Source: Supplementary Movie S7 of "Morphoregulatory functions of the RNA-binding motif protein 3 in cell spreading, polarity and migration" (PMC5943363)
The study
The authors lower or raise RBM3, a cold-inducible RNA-binding protein, in cell lines and primary myoblasts, and examine cell shape and movement. For live imaging, B104 neuroblastoma cells were transfected with EGFP alone (control), EGFP plus RBM3 siRNA (knockdown), or an EYFP-RBM3 fusion (overexpression). After 48 h they were replated onto fibronectin-coated (5 µg/ml) glass coverslips and filmed by confocal microscopy at 35–37 °C and 5% CO2.

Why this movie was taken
It is one of the examples of real-time imaging of single cells. The caption gives no condition; from the text and movie order it is most likely the overexpression condition, but this is not certain. If so, green is EYFP-RBM3; in a control it would be EGFP. Only transfected cells are visible. Single panel, one fluorescence channel, no printed clock or scale bar. Images were acquired every 5 min; the total time and the time since replating of the first frame are not stated.

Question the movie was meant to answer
What shapes do these cells take over time, and how, if at all, do they move?

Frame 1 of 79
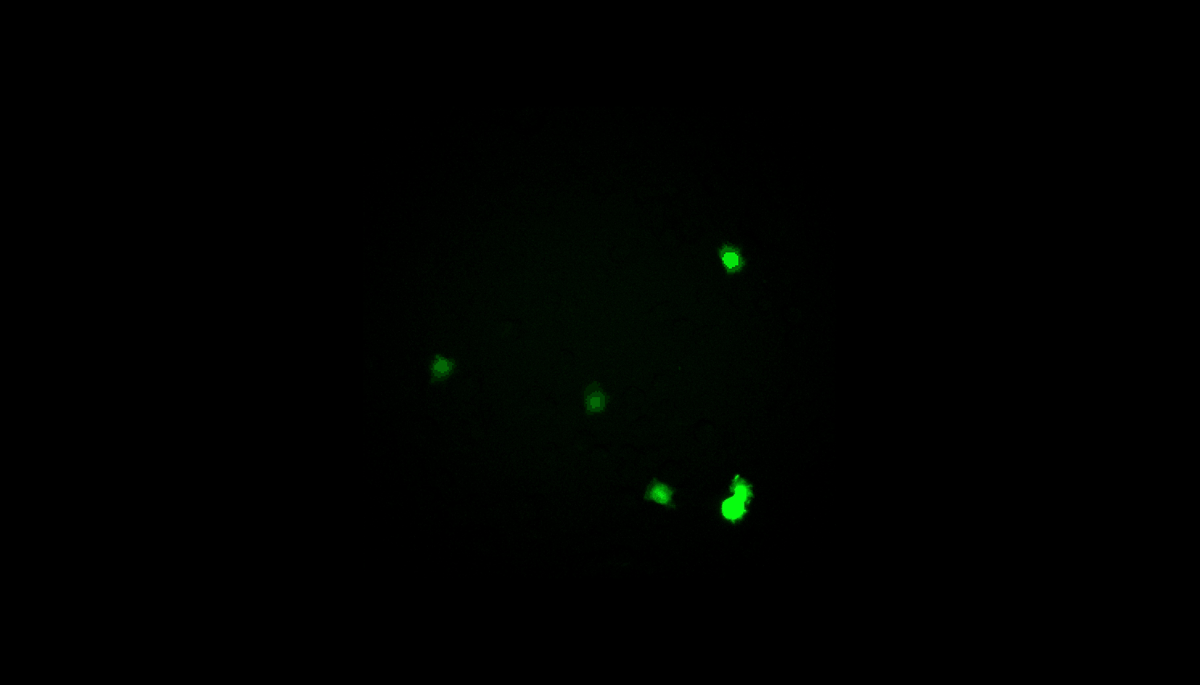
These B104 neuroblastoma cells are at an early, compact stage of engaging fibronectin. Integrins normally bind this matrix and link it to actin: Rac- and Cdc42-driven polymerization pushes out lamellipodia and filopodia, while RhoA and myosin contract the body and retract the rear. A cell migrates directionally only if it keeps these activities at opposite ends; otherwise it spreads evenly, or extends and withdraws protrusions in place. RBM3 binds RNA and is known from other work to support translation, so its level could alter the supply of proteins that build adhesions or set polarity. The experiment asks whether that changes shape and movement; this is probably the overexpression condition, but the frame cannot confirm it.

About six transfected cells are visible, four separate and two very bright ones apparently touching, although a single lobed cell or a recently divided pair is possible. Their unequal fluorescence probably reflects unequal plasmid uptake and expression. Most are small and rounded to polygonal, with short corners or fine spikes at their edges, so they have attached and begun probing the substrate, but none has a long process or a clear front and rear. The brighter centres could be nuclear enrichment or simply thicker cell bodies.

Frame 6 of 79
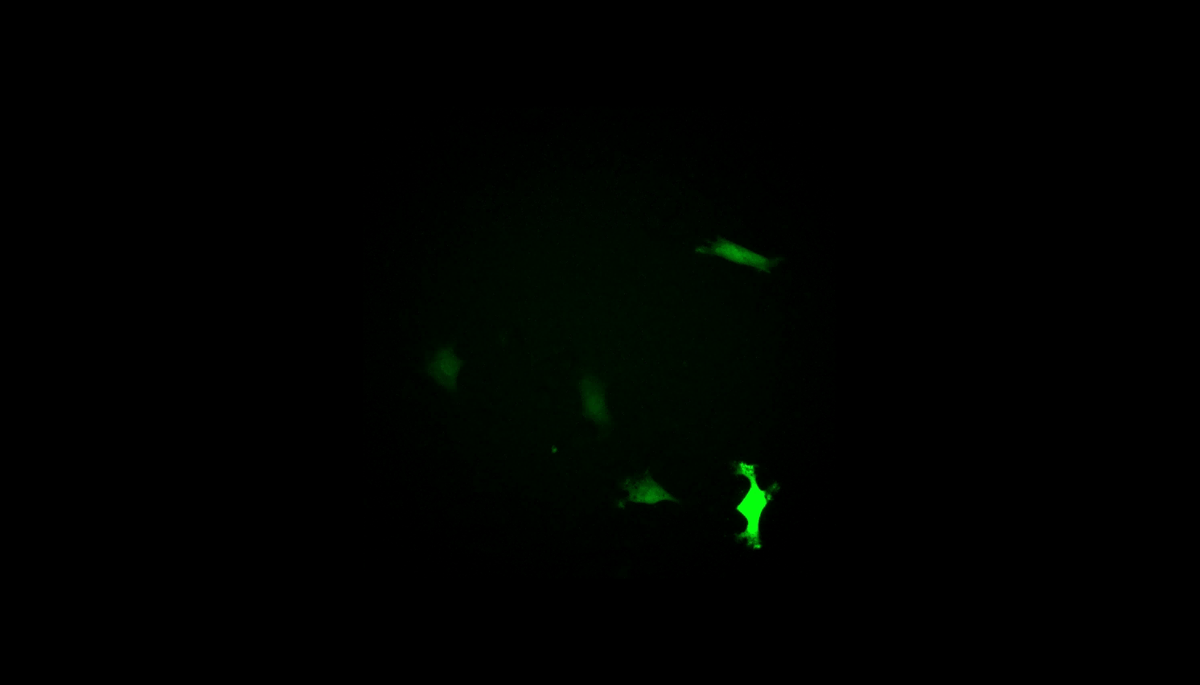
The cells have moved from probing to spreading and breaking symmetry: within 25 min, polymerizing actin has pushed out their margins, and new fibronectin adhesions probably hold the gains while myosin draws in the edges between them. The upper cell shows this sequence, first flattening into a polygon within 5 min, then narrowing into a spindle with ragged protrusions at both ends. The brightest cell extends opposite arms with fan-like, ruffled tips, and its smooth, inward-curved sides suggest tension between anchored ends. The neighbouring cell becomes triangular, with a broad, irregular edge opposite a tapered tail, the nearest to a front-rear shape. The two dim cells spread more slowly.

Cell bodies barely shift, so polarity is appearing without sustained migration. Dimming fits thinning as cells flatten, though bleaching may contribute; the fading bright centres favour thickness over nuclear enrichment. The supposed bright pair now looks like one continuous cell, making five in all.

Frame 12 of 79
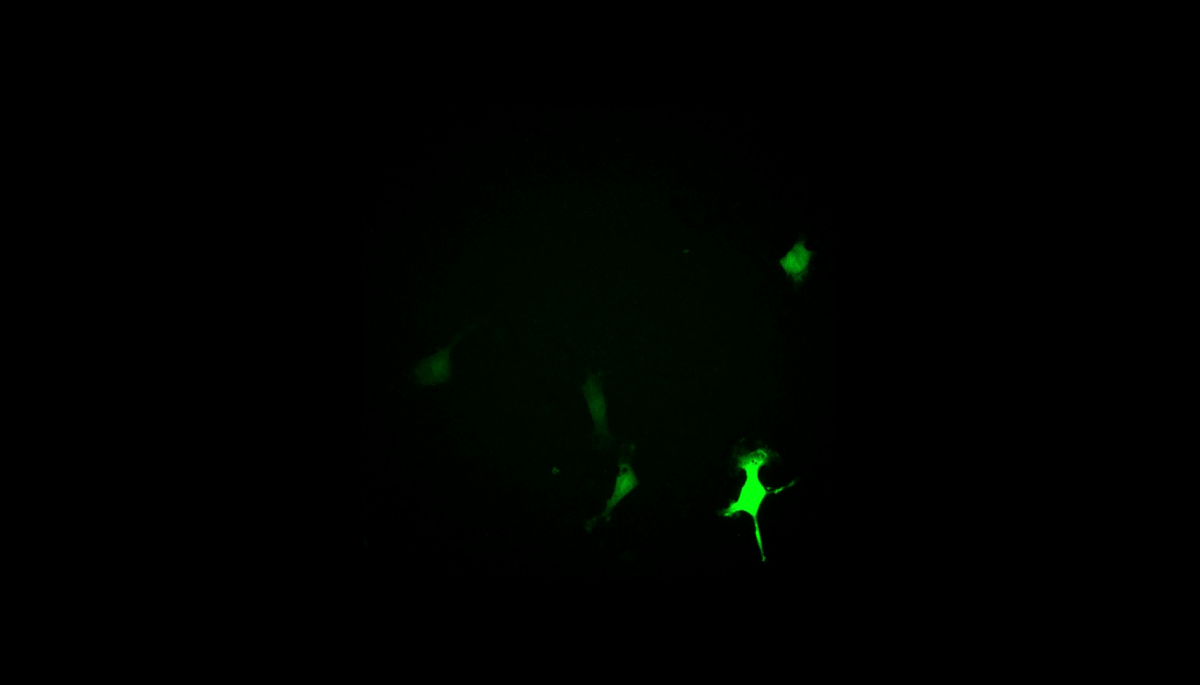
Polarity is now producing movement, but unevenly. The upper cell stretches for 20 min into a spindle with a thin tail behind a fan-shaped front, then within one 5 min interval loses the tail and snaps into a bright ball beside that front. Rear adhesions probably gave way under myosin tension; a small spot left along the old tail's path may be a membrane remnant. Five minutes later the cell has re-spread as a polygon, displaced by more than a body width. Such quick re-spreading without division argues against mitosis, and the brief brightening supports thickness as the cause of earlier dimming.

The neighbouring cell instead withdraws its tail and stretches between the two corners of its former broad edge, so the front-rear shape noted earlier did not last. The brightest cell widens one ruffled fan while the opposite arm thins to a neurite-like process, and it advances slightly toward the fan. The leftmost dim cell grows a slender process; the central one elongates nearly in place.

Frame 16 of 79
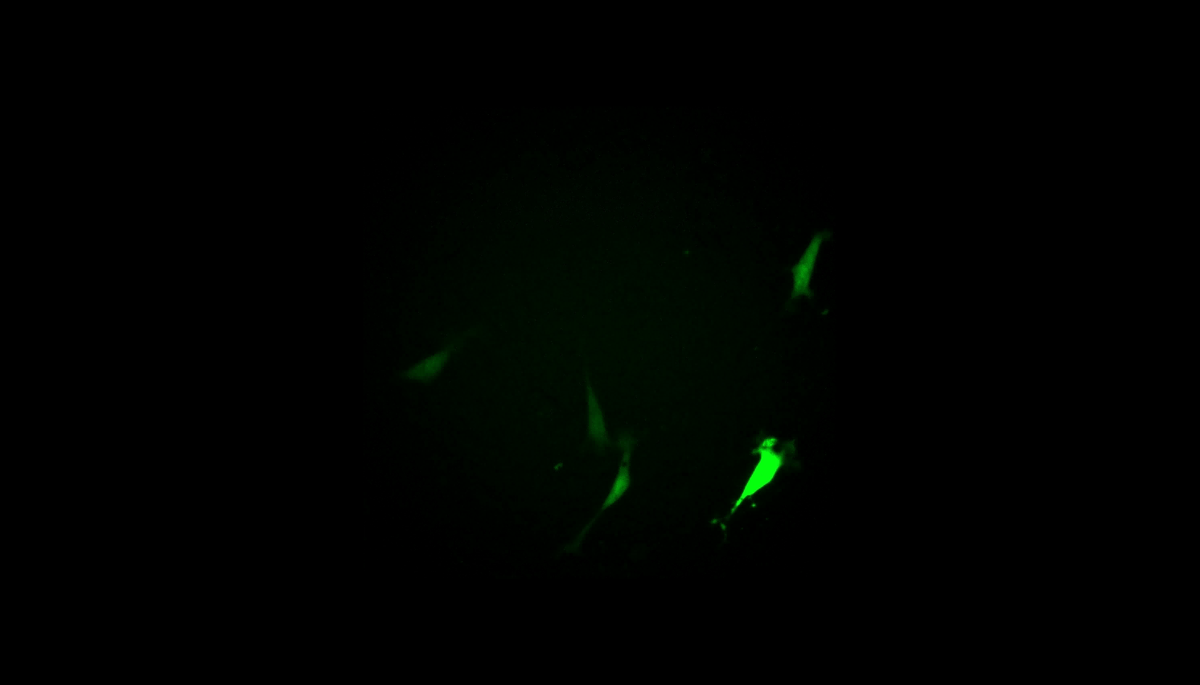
The brightest cell resolves competing protrusions into one front and one rear, and now migrates. Within 5 min it loses its side process and shortens the thin neurite-like arm, which is gone 5 min later, so that arm was transient. The other rear arm becomes the tail while the ruffled fan persists and the body advances toward it by roughly a body width. Rac-driven actin assembly probably holds the front while myosin clears the rest. The tail is now beaded, with spots near the old arm tip that are probably adhesive remnants or still thinly connected.

The upper cell re-polarizes from polygon to spindle in 10 min, then draws in a rear prong, near which a separate spot appears. This supports the earlier remnant interpretation, as does the first spot staying in place. Its body moves little.

The neighbouring cell lengthens its process to a small spread tip, but its body barely advances. The two dim cells narrow into spindles. Elongation is therefore common here, while net movement requires one end to release.

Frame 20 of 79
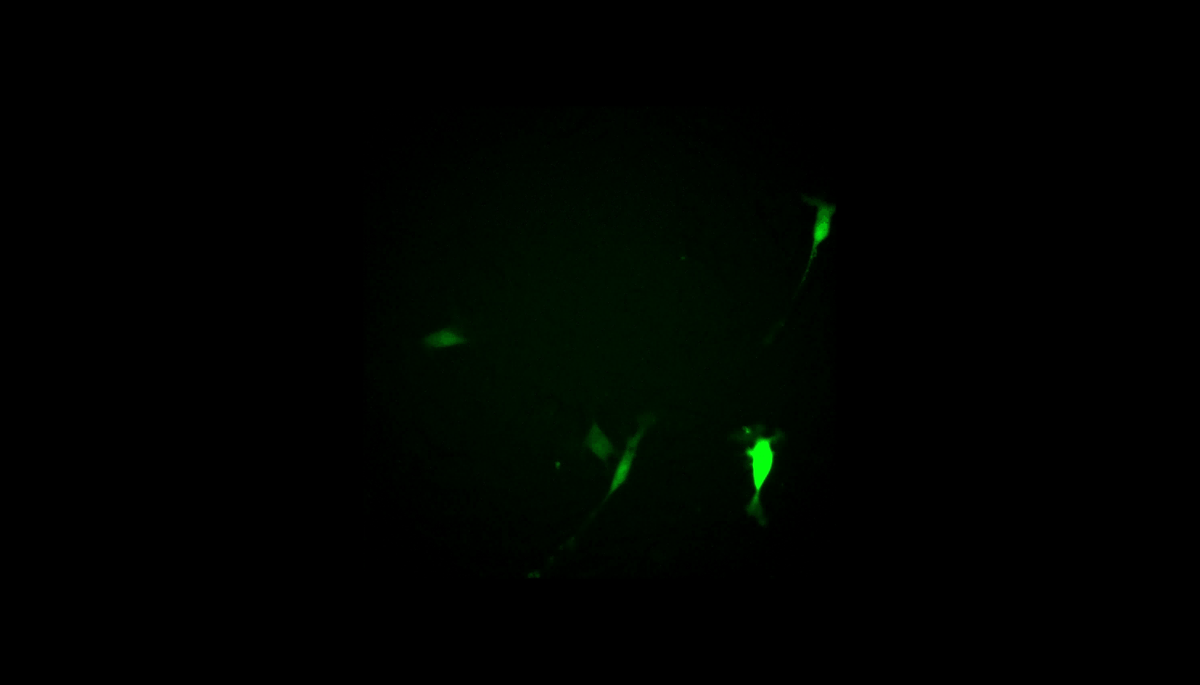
The cells keep re-deciding their polarity, and a long process does not by itself predict whether a body moves. The brightest cell stalls: its tail shortens into the body within 10 min, but instead of advancing, the cell throws out side processes and then spreads a new thin fan at the cleared rear. Myosin probably won there briefly before local Rac activity restarted protrusion. The spots near its old tail rejoin continuous processes, so they were thinly connected, not remnants.

The upper cell extends both ways, with a broad front and a beaded tail growing well beyond its former rear margin. Its body creeps, then jumps forward in the last 5 min, so the tail is partly active, neurite-like outgrowth, not just rear left behind. The neighbouring cell likewise lengthens both ends while its body shifts little, consistent with balanced tension.

Both dim cells withdraw a slender process and shift their bodies: the leftmost turns compact within 5 min, while the central one shortens into a diamond closer to its neighbour.

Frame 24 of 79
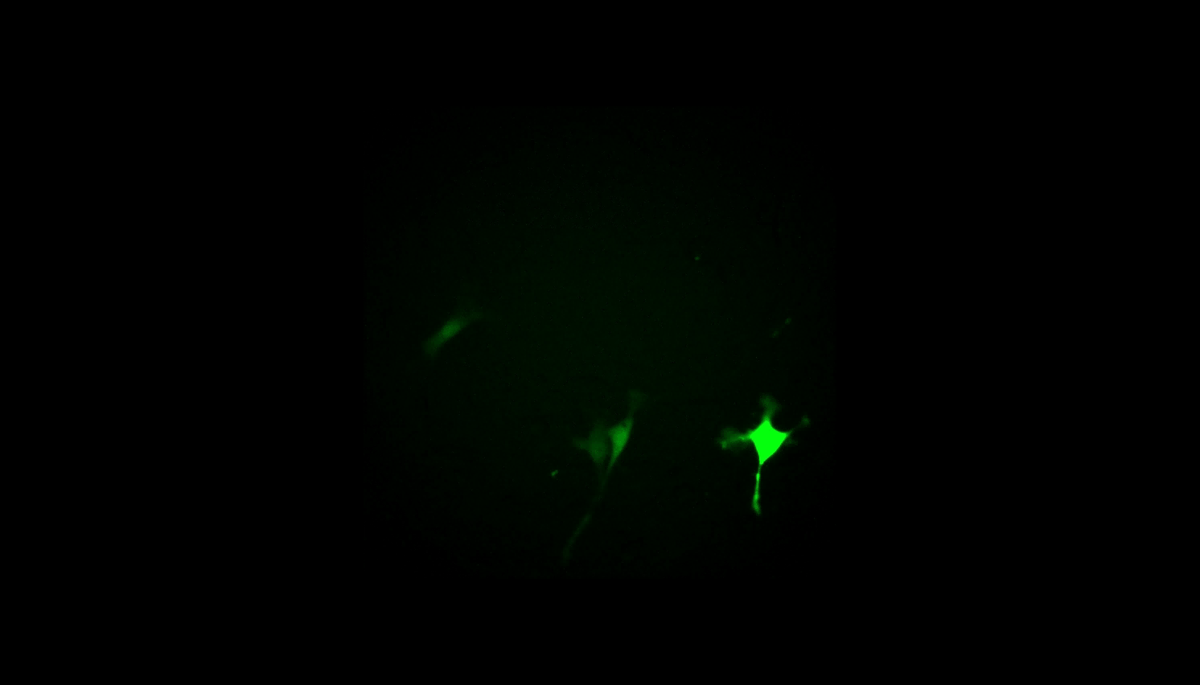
Rear release now drives the clearest movement, while competing protrusions decide its direction. Within 5 min the upper cell loses its long tail and its body shifts to the field edge, and after another 10 min it has left view. Spots persist where the tail tip lay, so strongly adhered membrane probably tore off there. An older spot is now drifting steadily, which weakens the idea that it is a firmly anchored remnant.

The brightest cell enlarges the ruffled veil at one end, then divides it into three arms over about 15 min. The opposite, recently spread fan collapses into a thin, beaded process as the body moves away from it, so the cell resumes its earlier direction after the stall: the new rear fan did not become a front. The body's inward-curved sides suggest myosin tension between several adhesions.

The neighbouring cell's long process shortens as its body advances toward the other end, so its earlier balance is broken. The central cell comes to lie against it, or partly overlaps it, and protrudes away from it. The leftmost cell re-extends into a spindle with little net movement.

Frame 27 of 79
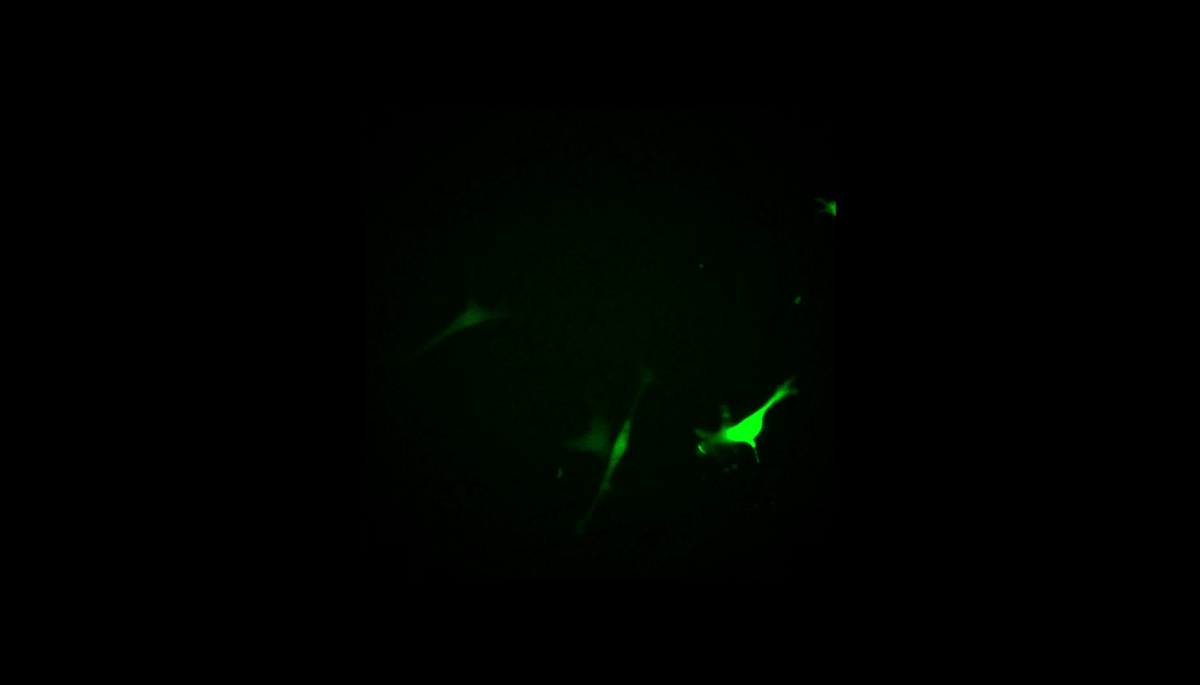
The brightest cell resolves its competing arms into a new two-ended axis, turning rather than persisting in its earlier direction. Its short side arm disappears within about 10 min, while another arm swings outward and thickens into a stout process with a frayed tip. The beaded process holds until the last 5 min, then abruptly shortens to a thread, probably because its adhesions yielded to myosin tension. The body shifts modestly toward the opposite, ruffling veil, where Rac-driven actin assembly is probably still active.

The leftmost cell now moves after much shape change in place: its body advances about one body width toward a broadening end, while its rear thins into a longer tail. The neighbouring cell first shortens its long process, then partly re-extends it and lengthens the other end; its body narrows but stays put, so tension looks balanced again. The central cell remains against it, fanning away.

A spiky cell margin enters at the field edge, possibly the departed upper cell returning. The spots left by that cell's tail have shifted, arguing against firm anchorage.

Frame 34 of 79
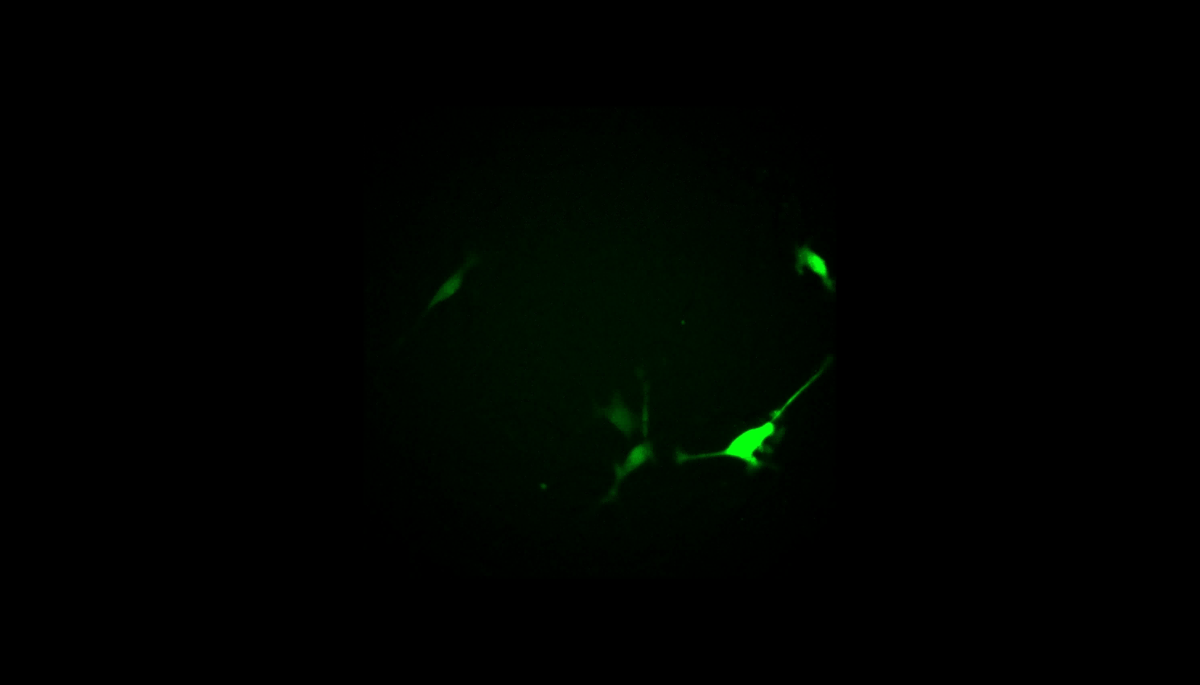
The cells keep switching between protrusion and contraction, and none holds a front for long. The brightest cell's ruffling veil, its apparent front last time, splits into arms and within 20 min is replaced by one thin straight process, while the opposite process lengthens and thins. The body stays nearly in place, suggesting balanced pull. In the last 5 min its shoulder rounds away from the longer process, leaving a narrow, kinked link, so tension there has probably eased; ruffling has moved to the flank.

The cell entering at the field edge, probably the returning upper cell, draws in its branches, briefly becomes a bright ball, then re-spreads within 10 min further into view. That again fits contraction and adhesion release rather than division.

The leftmost cell withdraws its broad end, compacts, then grows a new process at an angle and moves toward it. The neighbouring cell loses much of its lower process and thickens, while the central cell shifts alongside its remaining long process. The loose spots keep drifting, consistent with detached debris.

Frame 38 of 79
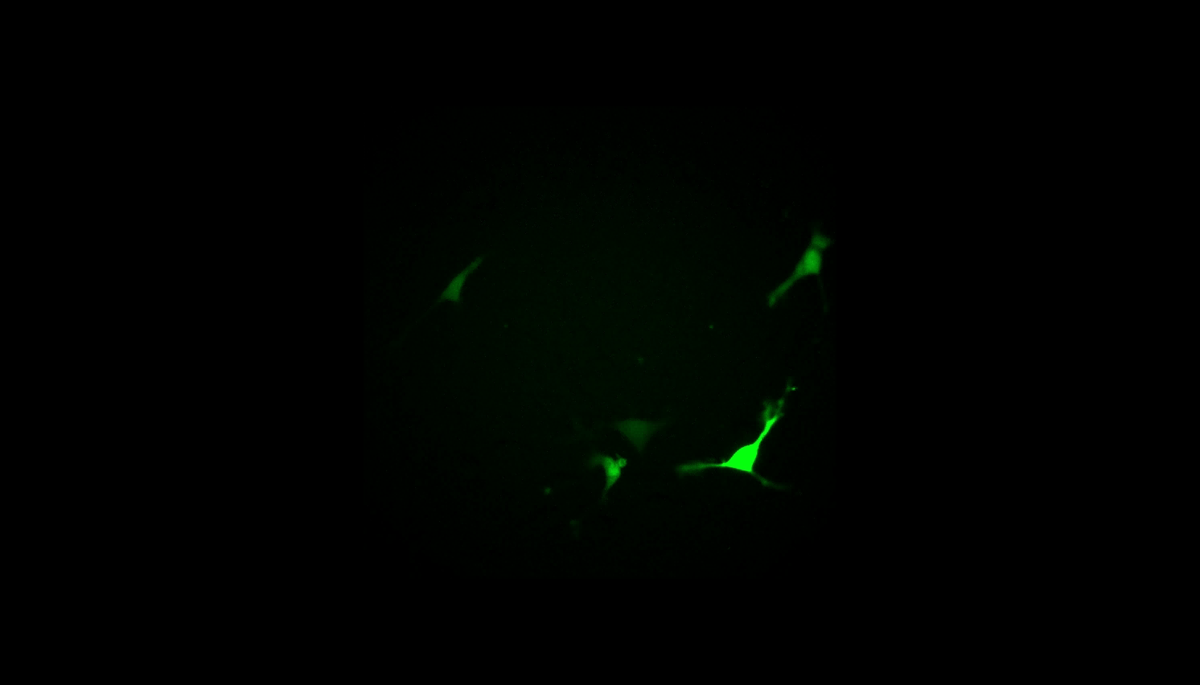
Contraction and renewed protrusion now occur together within single cells, so shape changes quickly while most bodies barely move. The brightest cell pulls its kinked link straight within 5 min, so the slack noted earlier was brief, then shortens and thickens that process. Meanwhile its flank ruffles give way to ruffling farther along the process, reaching the tip by the end. They may travel like the growth cone-like actin waves known in neurites, but separate local bursts are possible. A slender third process grows from its lower corner.

The neighbouring cell keeps its long process for 15 min, then loses it within 5 min and recoils into a compact, brighter body. Rounded blebs or vesicles on the released side fit sudden tension release, and a faint spot near the old tip may be torn membrane. The central cell crosses the process's former position, though whether contact triggered release is unclear.

The returning cell dims as it spreads into three arms, whereas the leftmost cell forms a new corner with little net movement.

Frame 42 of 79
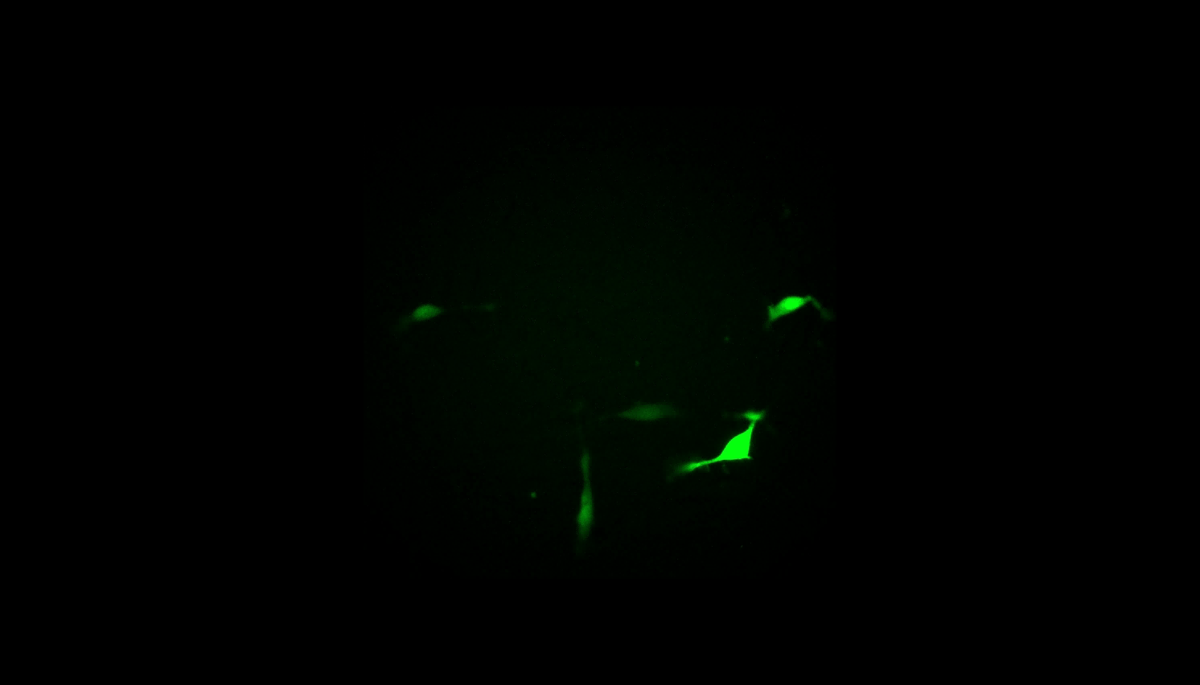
Several cells now convert stored tension into movement, because one end holds while another releases. The returning cell shows this best: for 15 min it lengthens one process with a widening tip while its body stays back near the field edge. Then within 5 min the body jumps about two body widths toward that tip, which barely moves, leaving a kinked, slack tail. This resembles the stop-and-go migration of young neurons, which alternate leading-process extension with translocation of the cell body [PMC7490296]; here myosin probably hauls the body up to an adherent front. Brightening fits a rounder, thicker body.

The neighbouring cell loses its blebs within 10 min, re-spreads into a spindle and migrates away from the side that released, so its recoil was followed by recovery rather than death. The leftmost cell withdraws its old process and advances, while its new corner becomes a slender trailing process.

The brightest cell shortens one process to a stub with a flared, ruffling tip and, in the last 5 min, loses its slender third process. Its body shifts little. The central cell narrows into a spindle nearly in place.

